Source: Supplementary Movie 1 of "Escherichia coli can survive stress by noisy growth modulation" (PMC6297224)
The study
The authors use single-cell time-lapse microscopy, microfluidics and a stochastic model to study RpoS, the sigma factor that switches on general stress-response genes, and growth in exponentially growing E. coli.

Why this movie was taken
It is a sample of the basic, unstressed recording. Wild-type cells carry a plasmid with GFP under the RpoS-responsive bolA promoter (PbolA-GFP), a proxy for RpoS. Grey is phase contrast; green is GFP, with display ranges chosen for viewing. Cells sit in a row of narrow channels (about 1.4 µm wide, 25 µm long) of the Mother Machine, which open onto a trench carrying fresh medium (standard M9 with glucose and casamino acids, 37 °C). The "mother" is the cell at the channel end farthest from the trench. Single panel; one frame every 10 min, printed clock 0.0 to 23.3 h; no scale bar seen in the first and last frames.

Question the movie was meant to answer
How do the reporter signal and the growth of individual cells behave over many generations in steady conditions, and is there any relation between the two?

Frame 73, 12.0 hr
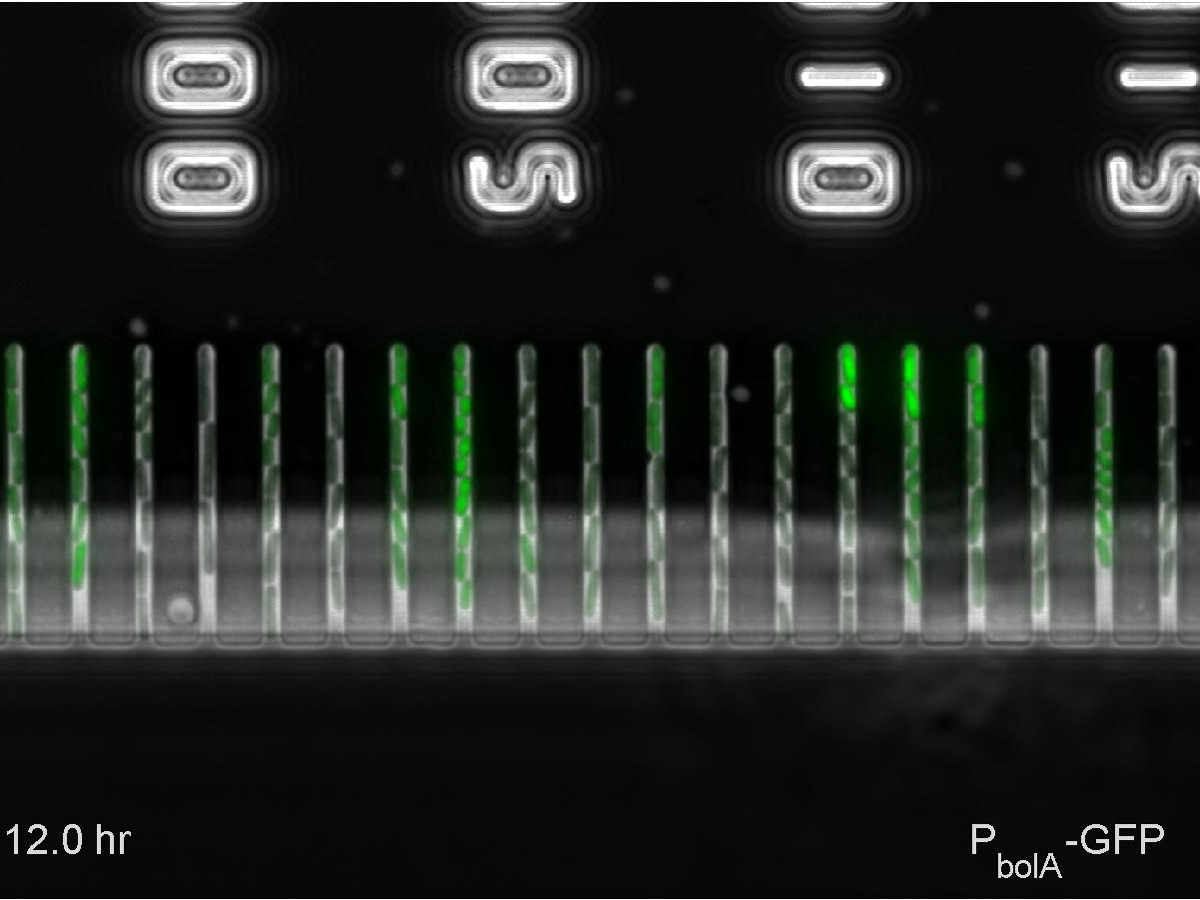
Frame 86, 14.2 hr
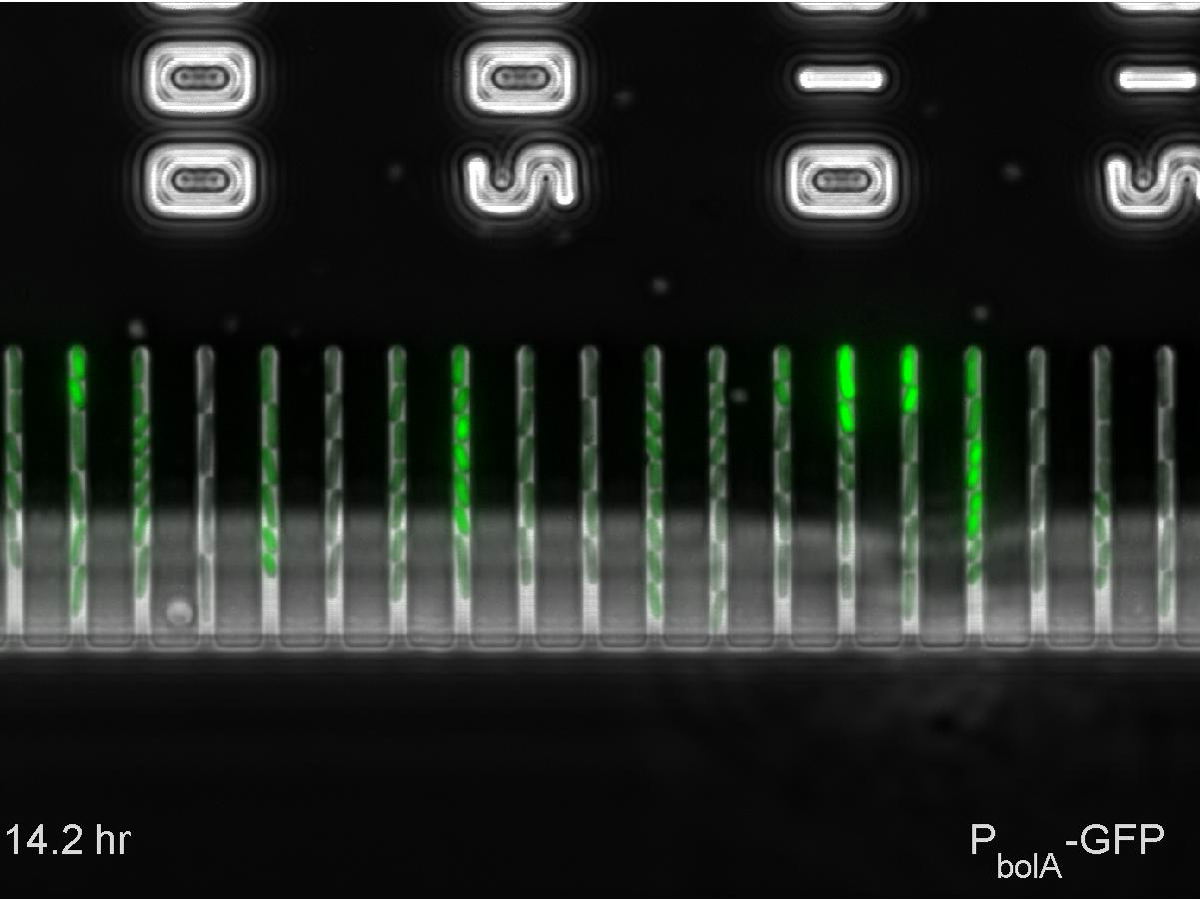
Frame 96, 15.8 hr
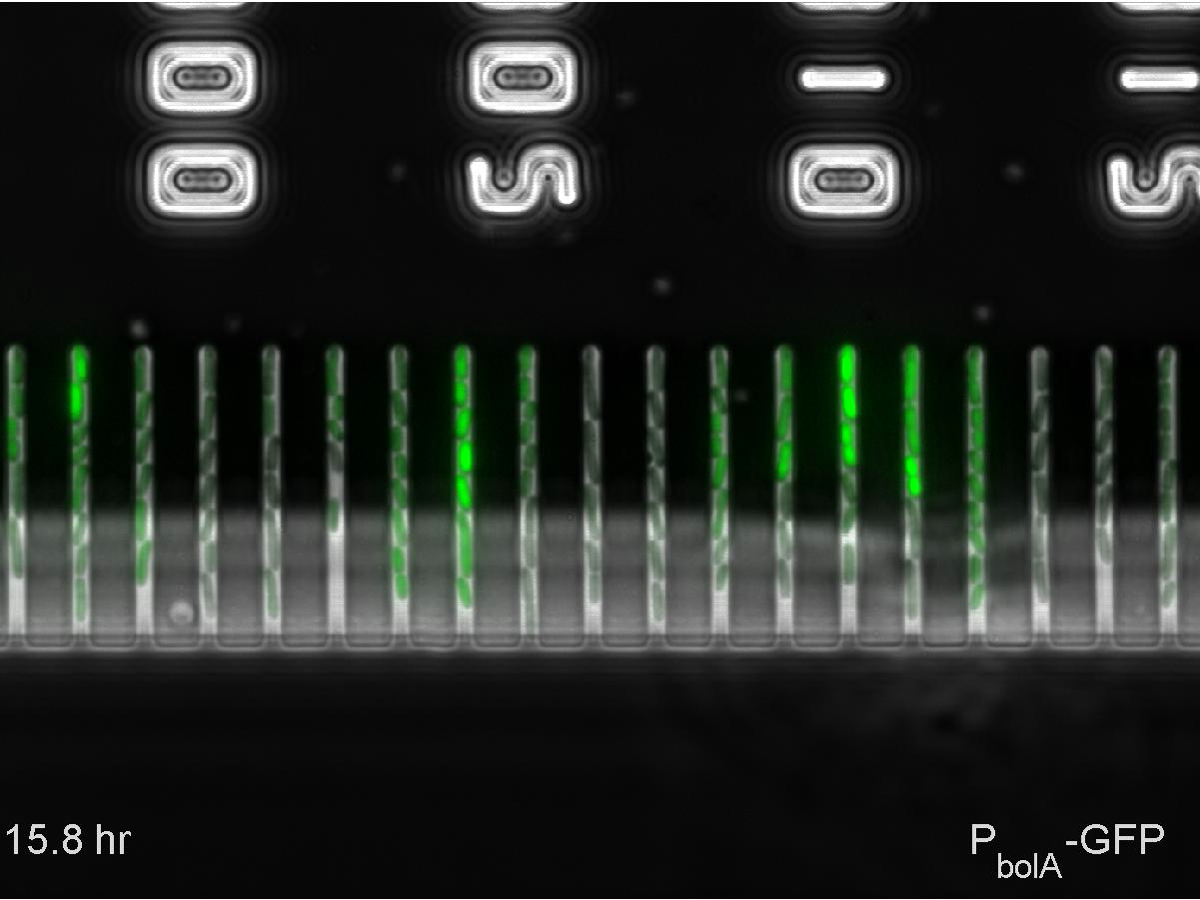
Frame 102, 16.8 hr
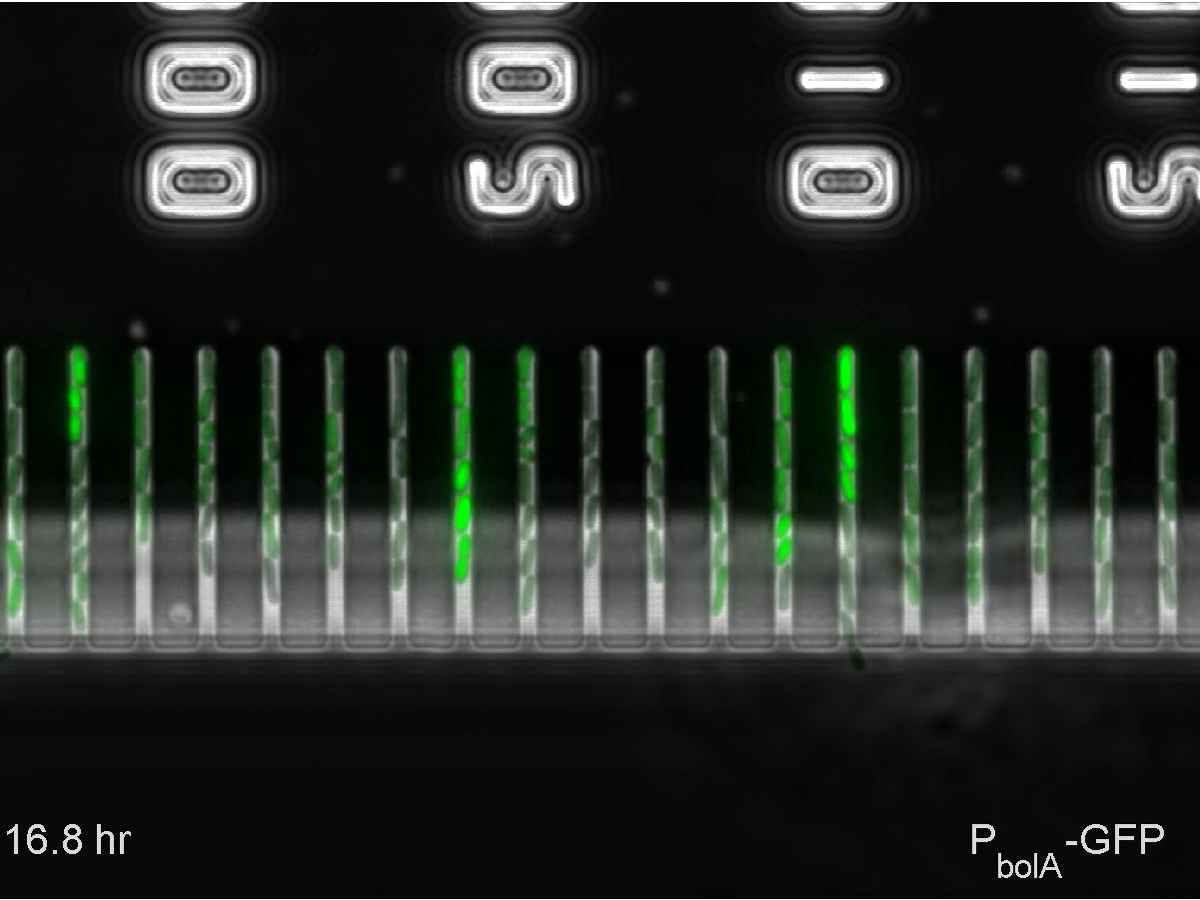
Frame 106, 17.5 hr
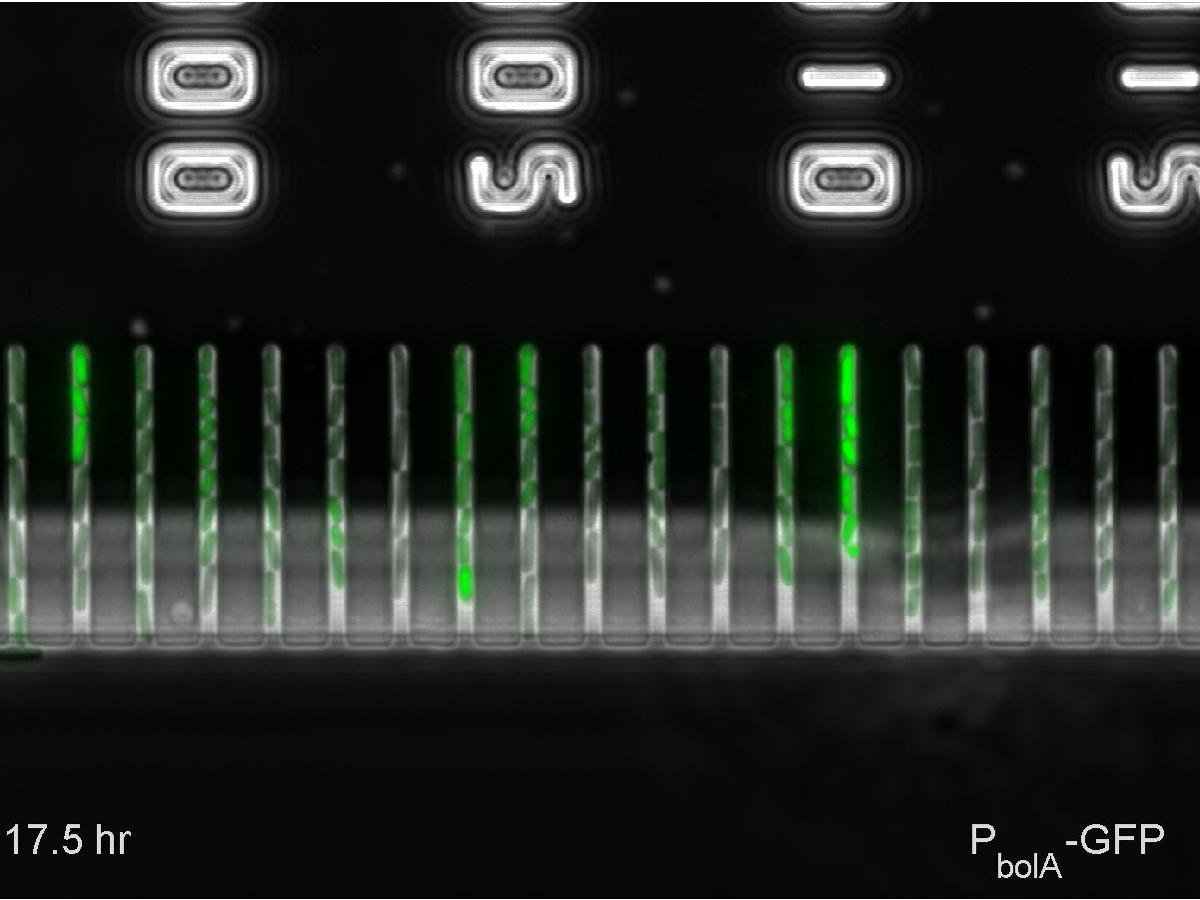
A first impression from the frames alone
Close relatives in one channel split into a bright slow branch and a dim fast branch. Seen: at 12.0 h a very bright pair that barely grows touches dim, long, growing relatives. The near-edge family splits likewise at 17.5-18.3 h and 21.0-22.8 h, and the strengthening family by 22.8 h. Inference: a small difference at division in RpoS regulators, plasmid number, old-pole material or growth could be amplified by feedback, because slow growth retains RpoS products and products might slow growth. The sharp boundary could also arise from dilution alone once growth rates differ, so it does not prove bistability.

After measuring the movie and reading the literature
Sister bacteria split into bright-slow and dim-fast branches
In five hand-tracked pairs of neighbouring sister bacteria, the one that grew faster ended dimmer in a stress reporter, and in three of the five it had been slightly the brighter one at the start.

Three tests that the strongest reading needs are missing: an unselected set of sister divisions, a direct measure of RpoS, and any perturbation of growth or RpoS. What follows is description from five selected splits in one movie.

The split itself is real in all three named channels: bright, slow cells touch dim, longer, faster relatives. In the stalled-pair channel the two bright cells are sisters of each other, growing at 0.15/h, and the dim cells come from the mother's previous sister, born near frame 43. The founding split is thus about five hours before the frame the first reader chose, and it is not clipped. Later contrast is clipped and is only a lower bound.

In five of five tracked pairs the outer sister grew faster and ended dimmer. In three of five (x=845, x=77, x=909) its GFP production per length also fell five- to eight-fold. In two of five, both in x=525, production stayed similar and unequal growth explains most of the gap, with the caution that the x=525 mother clips. Two other bright pairs stayed bright together, so splitting is not the rule at each division.

The first reader's idea of a small birth difference being amplified is not supported for reporter level: the cell that ended dim was slightly brighter at first in three of five pairs and dimmer in two. Differences of 12-21% and tip geometry make this weak.

The order of events is mixed. Growth clearly rose before production fell in one of three production drops (x=845). In the other two the order is unresolved. In x=525 production differed first, against growth leading. The paper's average for mother cells has growth leading by about half an hour, but this does not test sisters.

Position is not settled either. All five measured winners of brightness are the inner cell, which fits an old-pole effect or my choice of pairs; by eye, outer bright cells occur in other channels, and similar lineages occur on a pad and in CellASIC. Plasmid number is argued against by the paper's chromosomal and sigma70 controls. Bistability is untested.

The paper already reports the pulses, the feedback, and lineages slower and brighter than neighbours. Sister divergence in growth, GFP and survival is known. What is left is a small, sister-resolved extension that needs raw data and many unselected pairs.

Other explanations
1. Dilution alone with equal production per length: agrees with 2 of 5 pairs (both x=525), fails in 3 of 5 where outer production falls 5- to 8-fold. But in x=845 the totals are equal at frame 57, so the final level gap equals the length gap. About 15% as the whole account.
2. Plasmid number: chromosomal reporter and sigma70 plasmid reporter argue against, in mother cells, not sisters. About 5%.
3. Old pole or position: in all 5 measured pairs the brighter final cell is the INNER one, which speaks for this rival; pairs were chosen near the closed end, a selection bias. Against it, by eye the brightest cell is an outer one in x=461 frames 75-105, x=973 frames 80-90 and x=909 frames 85-99, and the pattern occurs on a pad and in CellASIC. Raised to about 12%.
4. Nutrient gradient or crowding: sharp boundaries between touching cells and dim mothers at the same depth argue against. About 4%.
5. Display artefact: x=845 and x=77 splits have no clipped pixels. Tip geometry may lower the inner cell's apparent initial brightness, weakening the 12-21% reversals.
6. Bistability: not shown; the paper's histograms are broad. Untested here. About 5%.

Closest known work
PMC6297224 (source; passages and figures opened) is nearest: same reporter, same slow bright lineages beside dim neighbours, growth leading activity in mother-cell averages. It does not compare sisters in the parts read.
PMC7932692 (passages opened): E. coli sisters' growth rates diverge after division then reconverge; GFP starts identical and diverges within two cycles; constitutive or lac GFP, no RpoS reporter.
PMC5559607 (passages opened): sisters become uncorrelated in heat survival early in the cycle; RpoS-dependent yiaG reporter used for basal activity; no multi-generation branches.
PMC6192656 (abstract only): model of expression noise, growth and dilution.
Left as new: a sister-resolved look at 5 selected splits, with the initially brighter sister ending dimmer in 3 of 5.

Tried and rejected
Automatic segmentation merged bright cells and caught walls; hand boundaries used instead. First strips missed channel tops. Rates without background subtraction overstated the fast branch: for x=845 frames 53-57 they gave outer 0.29 rather than 0.11.
My first draft claimed growth recovery precedes shut-off in general, with two of three cases; review narrowed this to 1 of 3 production drops clearly ordered. Not done: unselected sister set, sister tracking in other movies, bimodality, and the loss of one bright x=77 cell between frames 140 and 141.

